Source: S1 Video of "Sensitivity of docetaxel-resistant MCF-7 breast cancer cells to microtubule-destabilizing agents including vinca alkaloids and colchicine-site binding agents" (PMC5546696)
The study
The authors compare two human MCF-7 breast cancer lines, one selected for docetaxel resistance (MCF-7TXT) and a control line passaged equally without drug (MCF-7CC), and test how each responds to drugs that target microtubules.

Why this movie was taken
It is one of six live recordings following microtubules over time in drug. It shows MCF-7CC cells in 10 µM docetaxel (the caption and text say 10 µM; a figure legend says 2 µM). Green is GFP-tagged α-tubulin, transiently expressed, so only some cells are green. Blue is probably a DNA dye (Hoechst 33342 is named for other live imaging in the paper, but not for this movie). Single panel, deconvolved widefield fluorescence. Images are stated to be every 3 min for up to 2 h, starting about 5 min after drug addition; many file frames are repeats, and the number of distinct frames does not match this interval. No clock or scale bar is visible in the supplied frames.

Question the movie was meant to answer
Does the microtubule network of these cells change during docetaxel exposure, and if so how and when?

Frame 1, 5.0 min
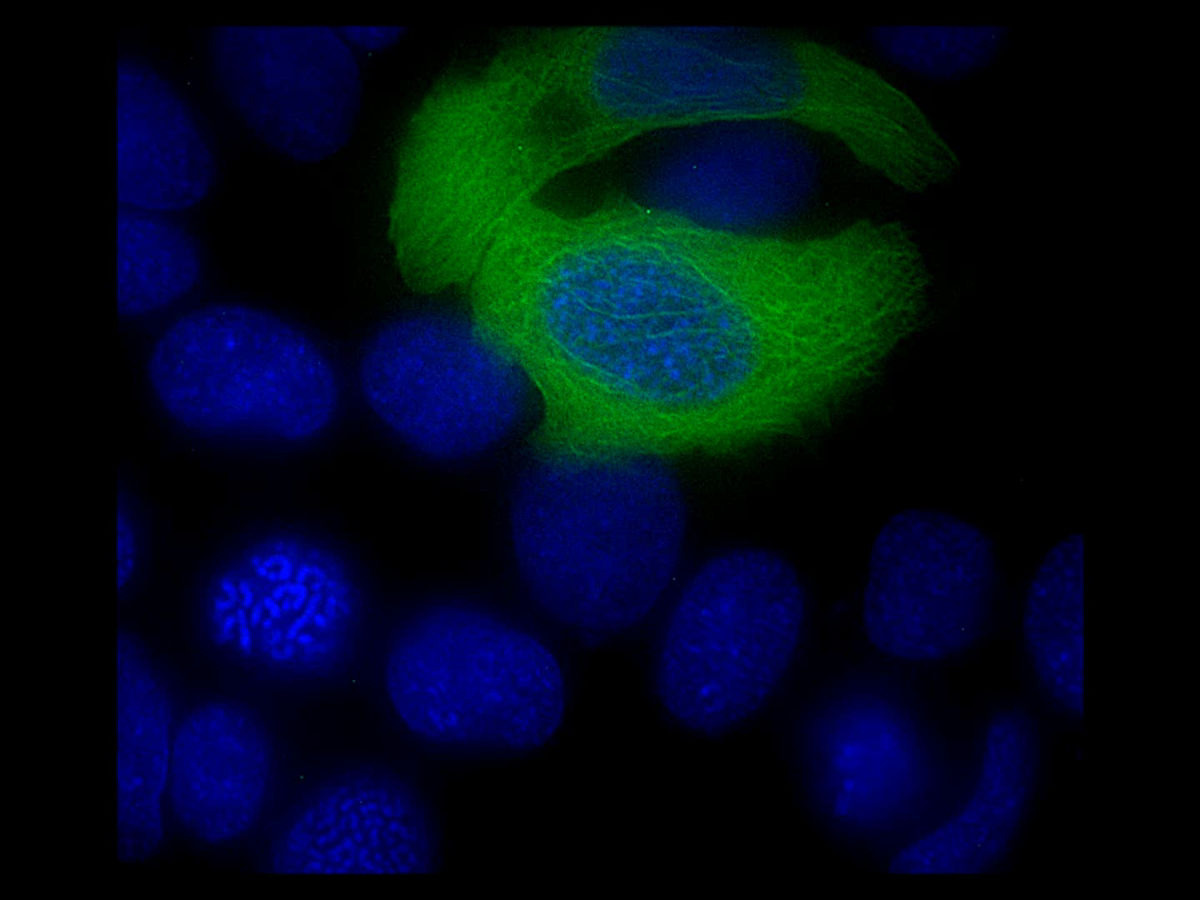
These MCF-7CC cells keep their shape, transport cargo and segregate chromosomes using microtubules, polymers of αβ-tubulin whose ends normally alternate between growth and shrinkage. Docetaxel is known to bind β-tubulin on the inner face of the polymer, stabilising it, suppressing these dynamics and, at micromolar doses, increasing polymer mass and often bundling it. The experiment asks whether and when that happens in cells not selected for resistance.

Five minutes into drug, the interphase network still looks largely ordinary. Two well-spread cells express GFP-α-tubulin, and both hold a dense mesh of fine filaments reaching the cell edge, with a few single or thinly grouped microtubules crossing the nucleus and no thick bundles. The spread margins are sharp while the rounded neighbours are blurred, so the focus is probably near the attached underside and these crossing filaments probably run beneath the nucleus. There is no pre-drug frame, so early stabilisation without rearrangement cannot be excluded; a still image does not report dynamics.

The neighbours show only their DNA, and most have smooth interphase nuclei. One has condensed its chromatin into separate, curved chromosomes, which fits late prophase or prometaphase, and another at the lower edge has finer threads, probably earlier prophase. Condensation this advanced probably began before docetaxel arrived. These cells will need a dynamic spindle, the structure taxanes usually disable, but without GFP their spindles can't be seen; only chromosome behaviour can report on them.

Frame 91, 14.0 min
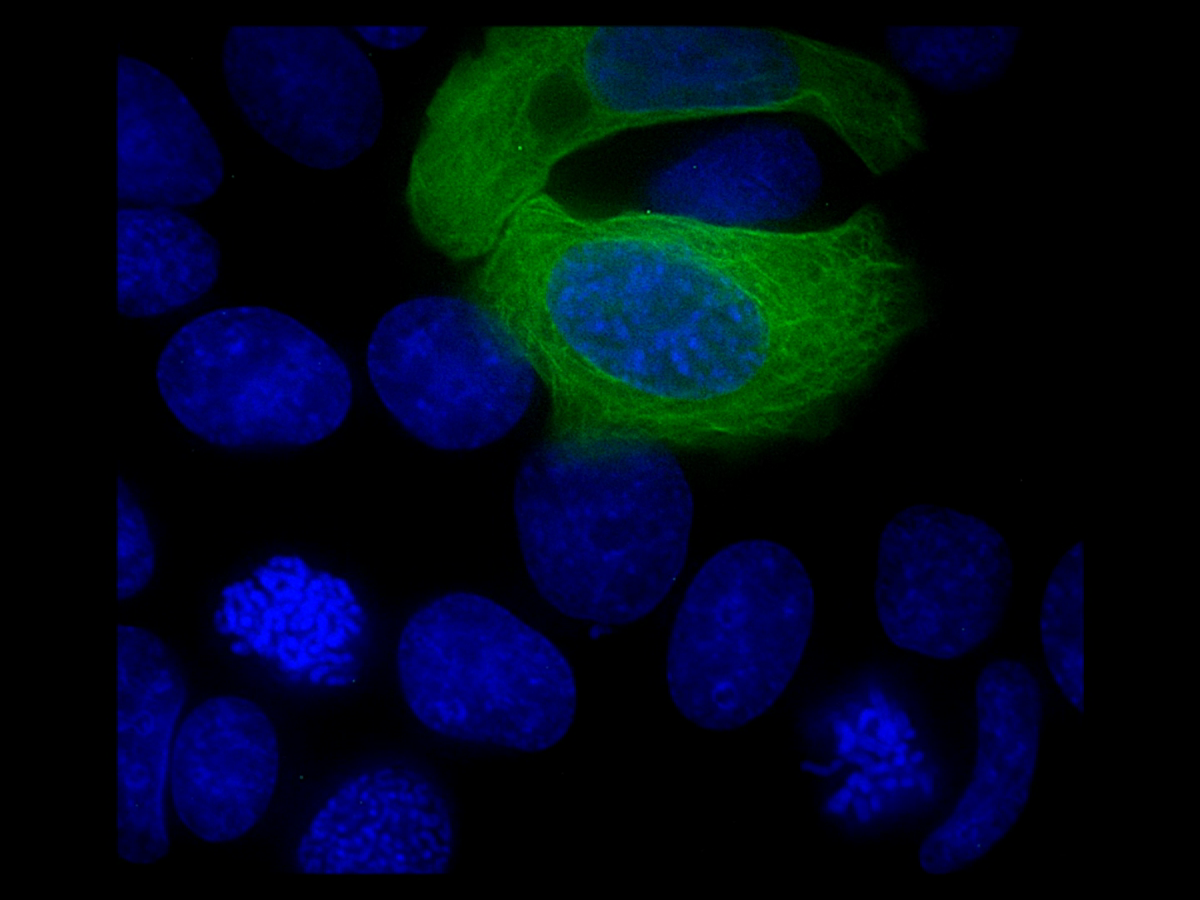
The microtubule network may be starting to reorganise, though the evidence is still ambiguous. Around the nucleus of the lower GFP-α-tubulin cell, filaments now stand out as longer, curving strands, while the mesh toward its free edge looks looser. Stabilised microtubules beginning to gather would fit, but the focal plane has climbed from the attached underside into the nuclei, which thins the overlap of filaments and makes strands stand out by itself. That climb also explains why the strands beneath the nucleus fade away.

The upper cell draws back its lobe gradually while its nucleus stays nearly in place, which is probably real but modest retraction. Its tapered arm also looks shorter, though a thin arm leaving focus would do the same.

The blurred cell at lower right is now clearly mitotic as it comes into focus, with condensed chromosomes and one protruding arm. Neither it nor the prometaphase-like cell has formed a metaphase plate, and the prophase cell still shows fine threads. Nine minutes is too short to call this arrest.

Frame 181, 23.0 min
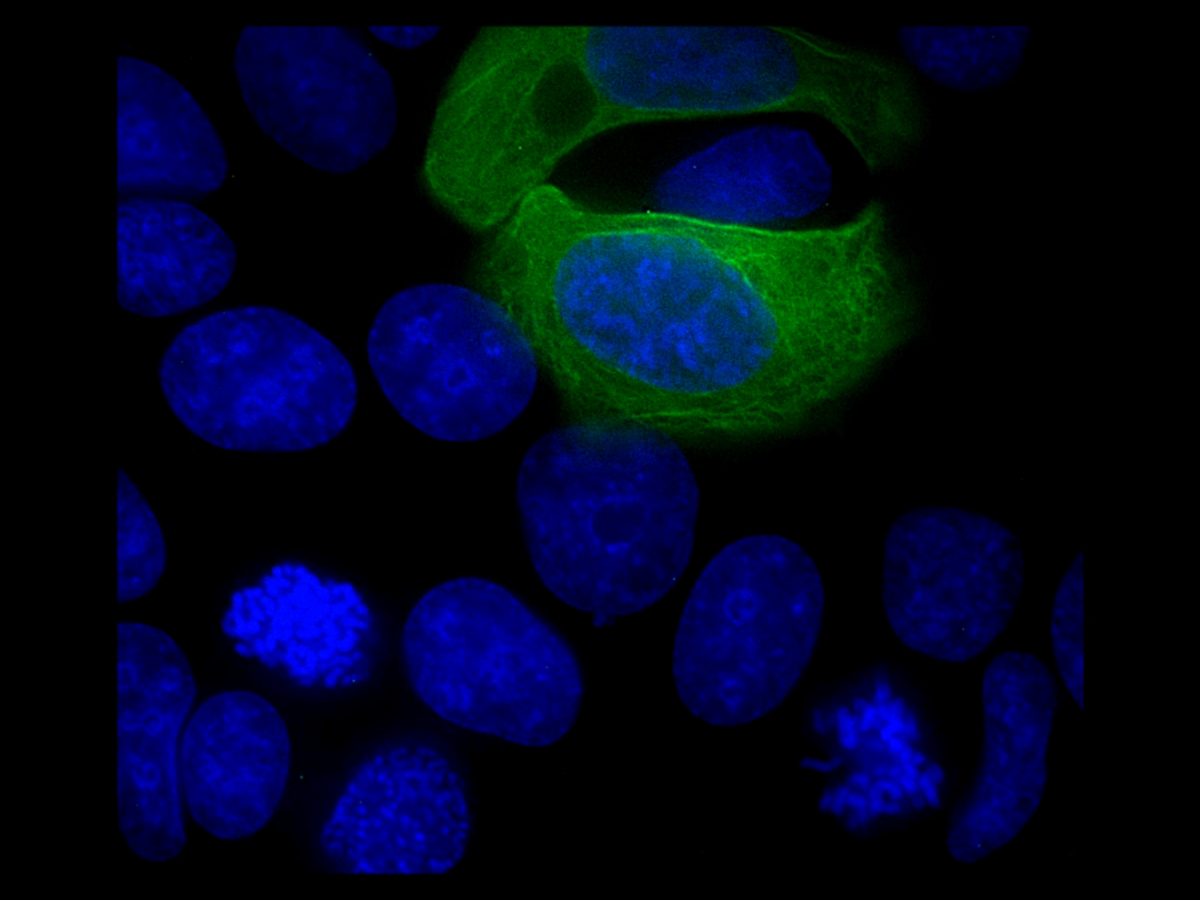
The mitotic neighbours still don't align their chromosomes. In the prometaphase-like cell the gaps between curved chromosomes fill in, but the whole mass covers about the same area as before and its centre is becoming too bright to resolve, so this looks like a change of focal slice and brightness more than real tightening. Condensin-driven shortening needs no microtubules and may continue in docetaxel, but it can't be read here; congression to a plate needs working kinetochore attachments, and none shows. The lower-right cell reveals more of its chromosomes as it comes further into focus, still with one stray arm and no clear plate. Eighteen minutes without alignment fits spindle poisoning but is not yet clear arrest, as undrugged prometaphase can last this long. The prophase cell's chromatin stays granular, without visible individualised chromosomes.

The upper GFP-α-tubulin cell continues to withdraw its lobe, by more than the field's slight drift, supporting real retraction. In the lower cell, microtubules line the border facing its unlabelled neighbour more distinctly, and curving filaments persist around the nucleus. That could be early bundling, but no thick bundles have formed, and fading GFP and a still-changing focal plane limit the comparison.

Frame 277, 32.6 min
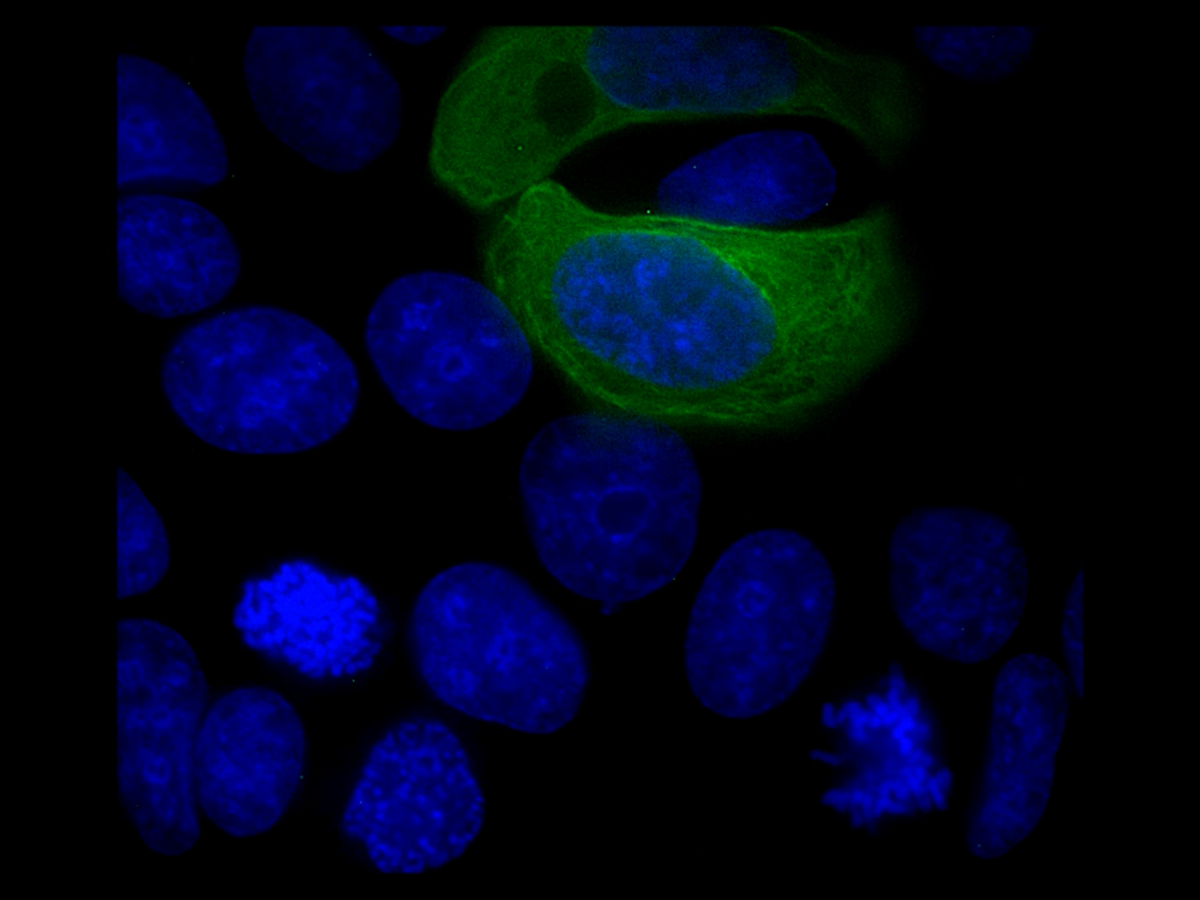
The lower GFP-α-tubulin cell now gives the best evidence so far that its microtubules are gathering, though the evidence is not yet secure. Curving filaments run alongside one another in arcs around the nucleus and beneath its lower margin, where the previous frame showed a blurrier mesh. Docetaxel-stabilised polymers could align this way as they associate laterally and the cell edge draws in. The focal plane has also kept climbing, and a higher slice through the cell shows its steep sides as stacked arcs; no thick bundles have formed. The upper cell keeps retracting its lobe, but its network is now too dim to judge; bleaching or defocus is likelier than depolymerisation, which docetaxel opposes.

The mitotic neighbours still have no plate. The lower-right cell's chromosomes show as a ragged crescent, arms projecting around a clearer area. Several arms, including the stray one, can be recognised from the previous frame, so this is probably a new slice through a nearly stationary mass and not chromosomes moving into a ring. The prometaphase-like mass stays compact. The prophase cell keeps its chromatin within a defined nuclear outline, notched on one side, suggesting slow progress; microtubule poisons can delay prophase in other cells, though untreated prophase varies.

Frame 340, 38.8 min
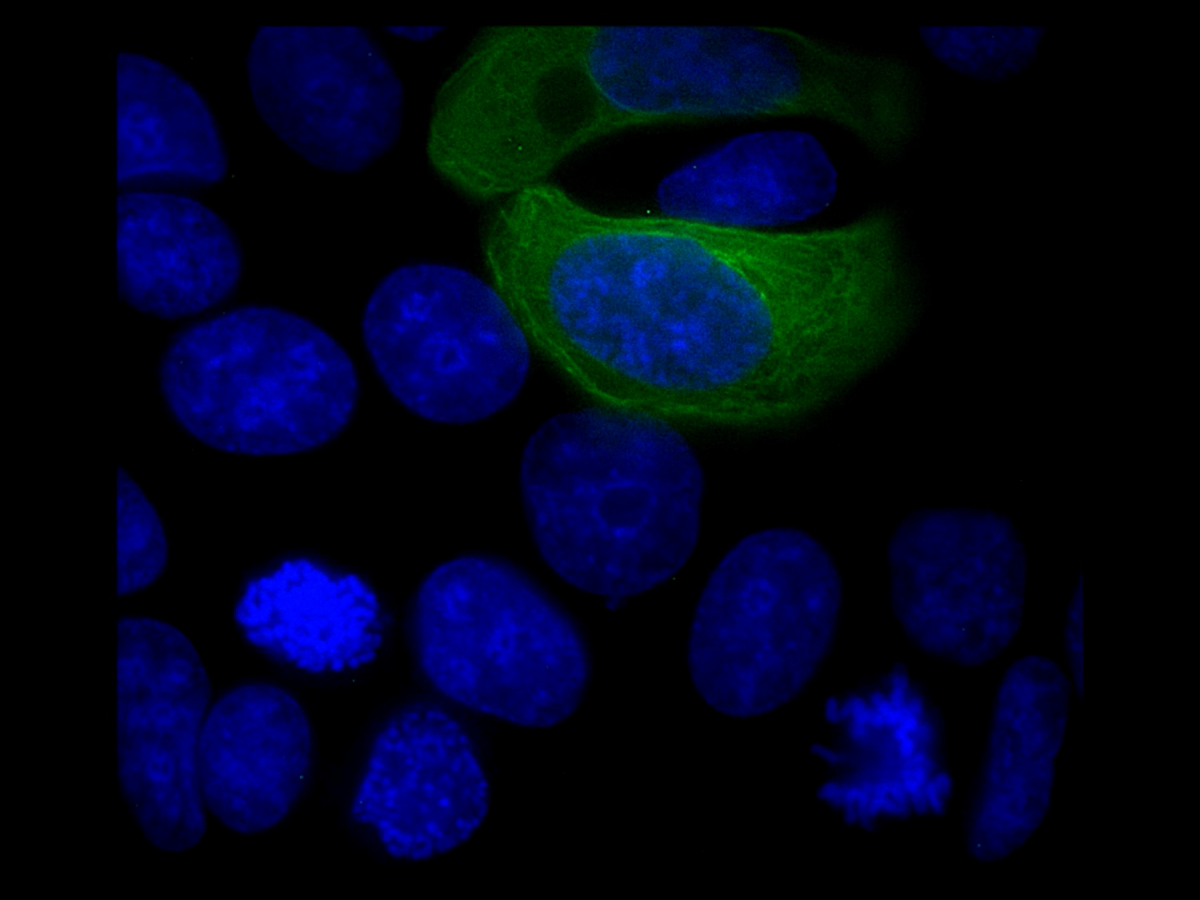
The mitotic neighbours now look stalled more than slow. The lower-right cell holds its ragged crescent almost unchanged, with the same stray arm and clearer centre, whereas undrugged prometaphase chromosomes usually shift visibly within minutes. Docetaxel damping of kinetochore microtubules would explain this stillness, although no spindle is labelled. The prometaphase-like cell keeps its chromosomes in a mass of the same size, with individual arms showing mainly at the rim because the centre is too bright to resolve. It forms no plate, and this picture says nothing about further condensation.

The prophase cell's nucleus shifts past its neighbours toward the large interphase nucleus, keeping the notch on its lower-left border. Its chromatin remains confined, giving no clear sign of envelope breakdown.

In the lower GFP-α-tubulin cell, microtubules run in slightly more distinct parallel tracks along the upper, left and lower-left margins, extending the suspected gathering gradually. The mesh toward the free edge persists without thick bundles.

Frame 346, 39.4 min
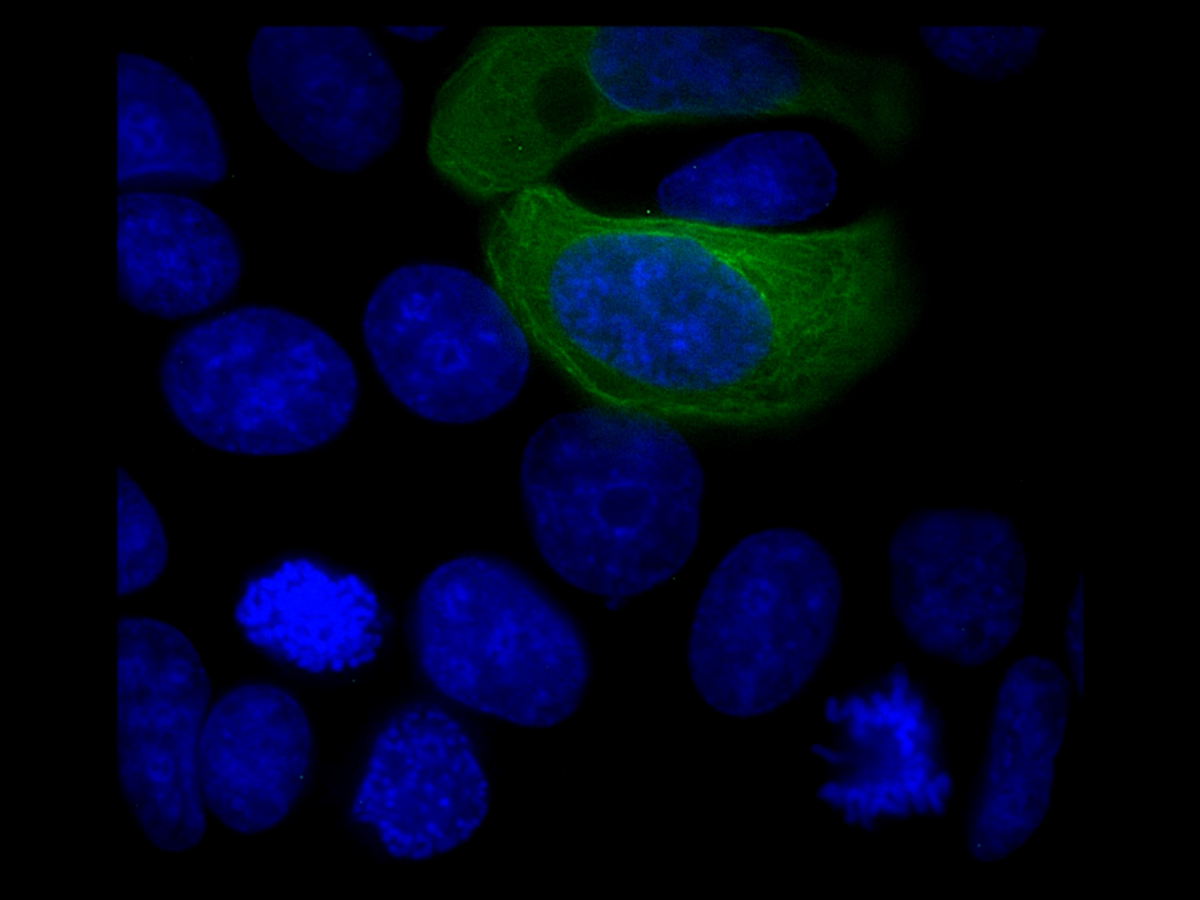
The cells show no biological change over this interval. The GFP-α-tubulin filaments, the prophase chromatin, the compact prometaphase-like mass and every arm of the ragged chromosome crescent match the previous frame, down to the finest grain. Living cells would normally show at least slight chromosome jitter or organelle movement, and even a docetaxel-stabilised network should be carried along by cell movement. This is therefore almost certainly a repeat of the same exposure, which the file is known to contain, and not evidence of frozen microtubules.

The stillness here adds nothing to the case for mitotic stalling. That case rests on the persistent lack of a plate and on the crescent's similar shape between distinct earlier exposures. The suspected gathering of microtubules into parallel tracks also stands where it was, neither strengthened nor weakened.

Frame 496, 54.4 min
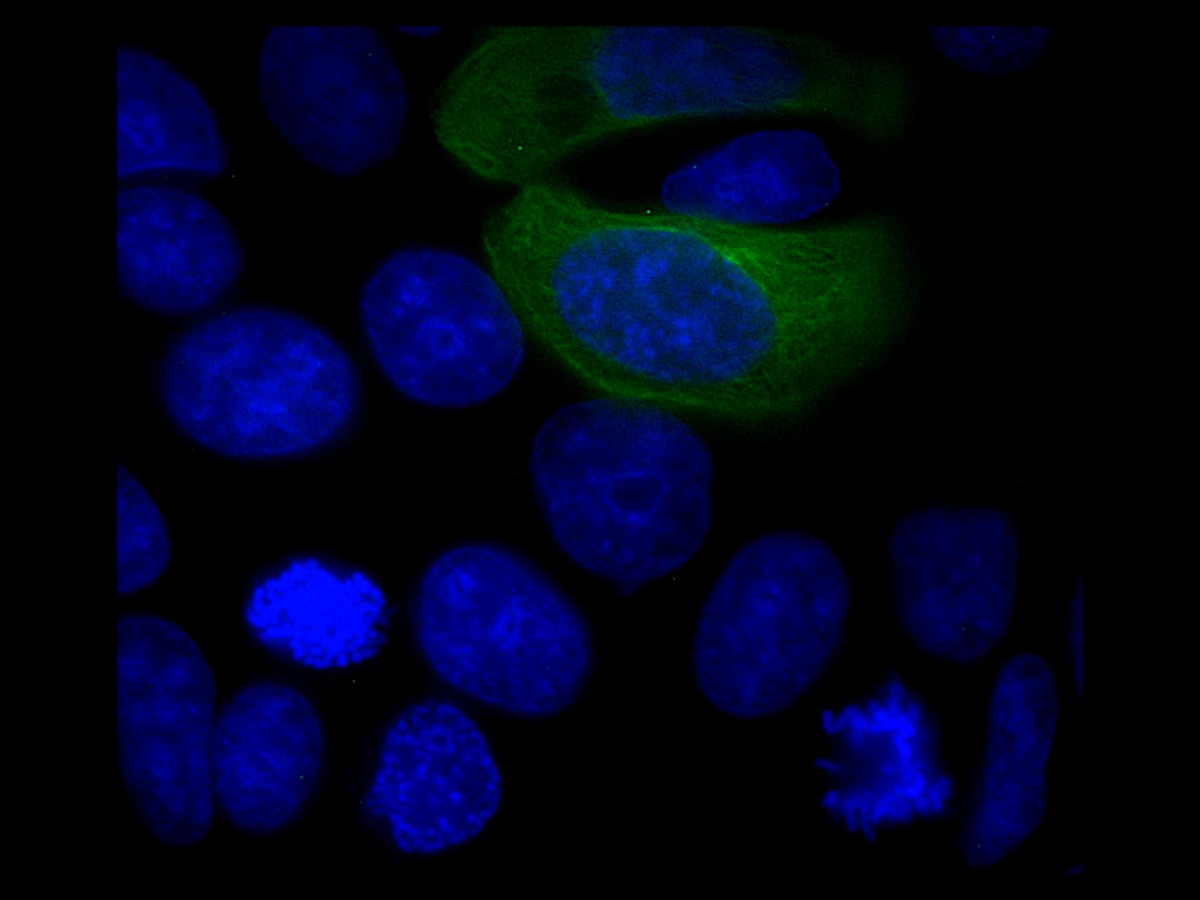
The mitotic cells remain stalled, apparently by the drug, almost 50 minutes into the recording. The lower-right cell keeps its ragged crescent, stray arm and clear centre, with only small changes of arms at the rim, so the same chromosomes are holding nearly the same places. The compact cell's chromosomes end in short, rounded knobs around a centre too bright to resolve, still without a plate or separation. Both fit failed congression, as expected if damped kinetochore microtubules keep the spindle checkpoint active, although no spindle is visible. The compact mass has hardly changed in size, so ongoing condensation is not shown.

The prophase cell's nucleus drifts further toward the large interphase nucleus. Its chromatin is still granular and confined, perhaps slightly softer; that could be defocus or stalled entry into mitosis. Neighbouring nuclei shift by different amounts, so these cells are still moving.

The upper GFP-α-tubulin cell withdraws its lobe from its labelled neighbour, opening the contact between them. The lower cell's parallel tracks persist but look less distinct as GFP dims, so bundling hasn't clearly progressed.

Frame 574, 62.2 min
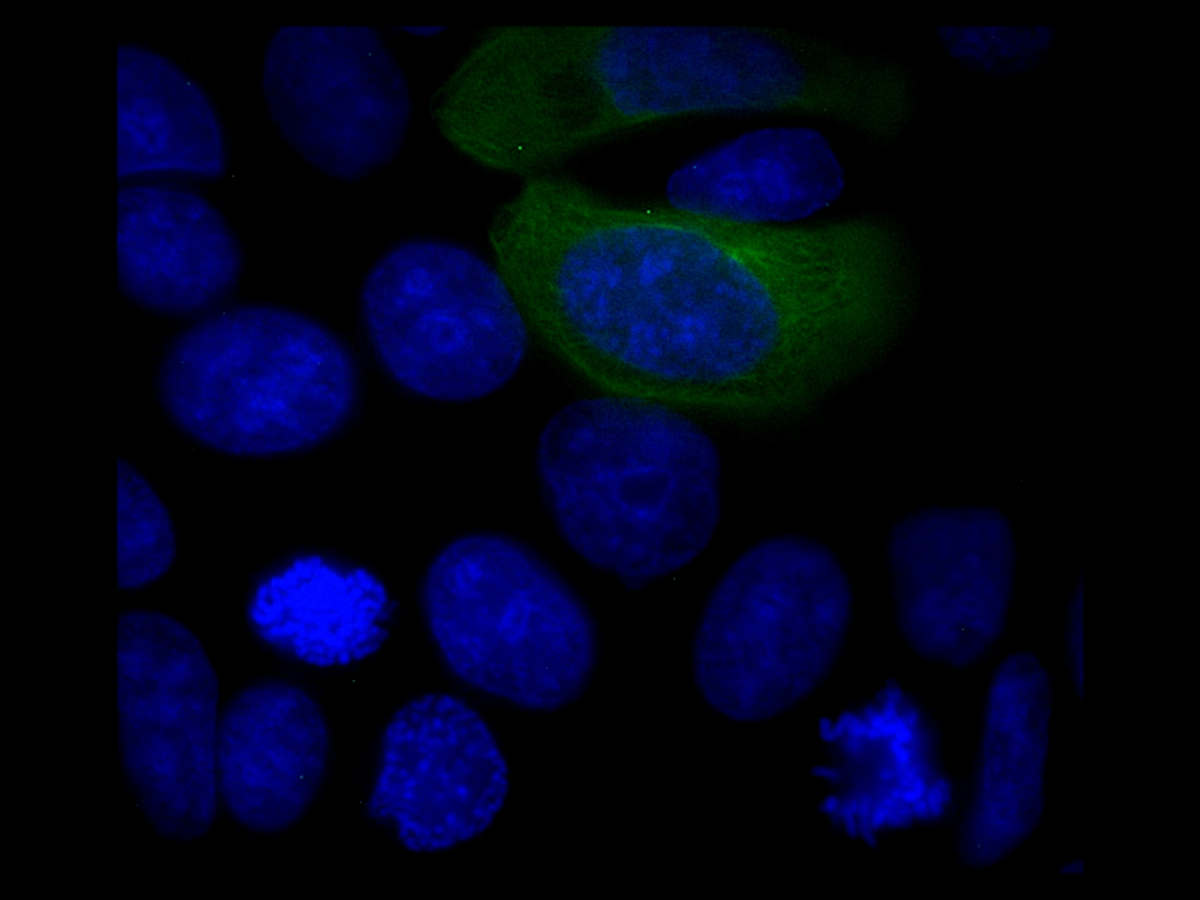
The two mitotic cells remain without a metaphase plate, in line with sustained spindle failure. The compact cell keeps its dense core and knobbed rim, with curved chromosome ends and small gaps slightly clearer at one side; that is probably slight reorientation or focus, not congression. The ragged crescent keeps its open side and protruding arms, with only slight shifts at the rim. Without a drug-free control or a visible spindle, docetaxel arrest remains an inference.

The prophase cell's chromatin looks somewhat more thread-like, especially near its rim, so last note's possible softening was probably defocus. Its outline and notch persist, so condensation may be advancing slowly without clear envelope breakdown.

The lower GFP-α-tubulin cell draws its left margin inward slightly, while the upper cell's lobe retreats a little further. Filaments still curve around the lower cell's nucleus, but as GFP dims they become harder to separate. Docetaxel has therefore produced no visible collapse or thick bundling of this network so far.

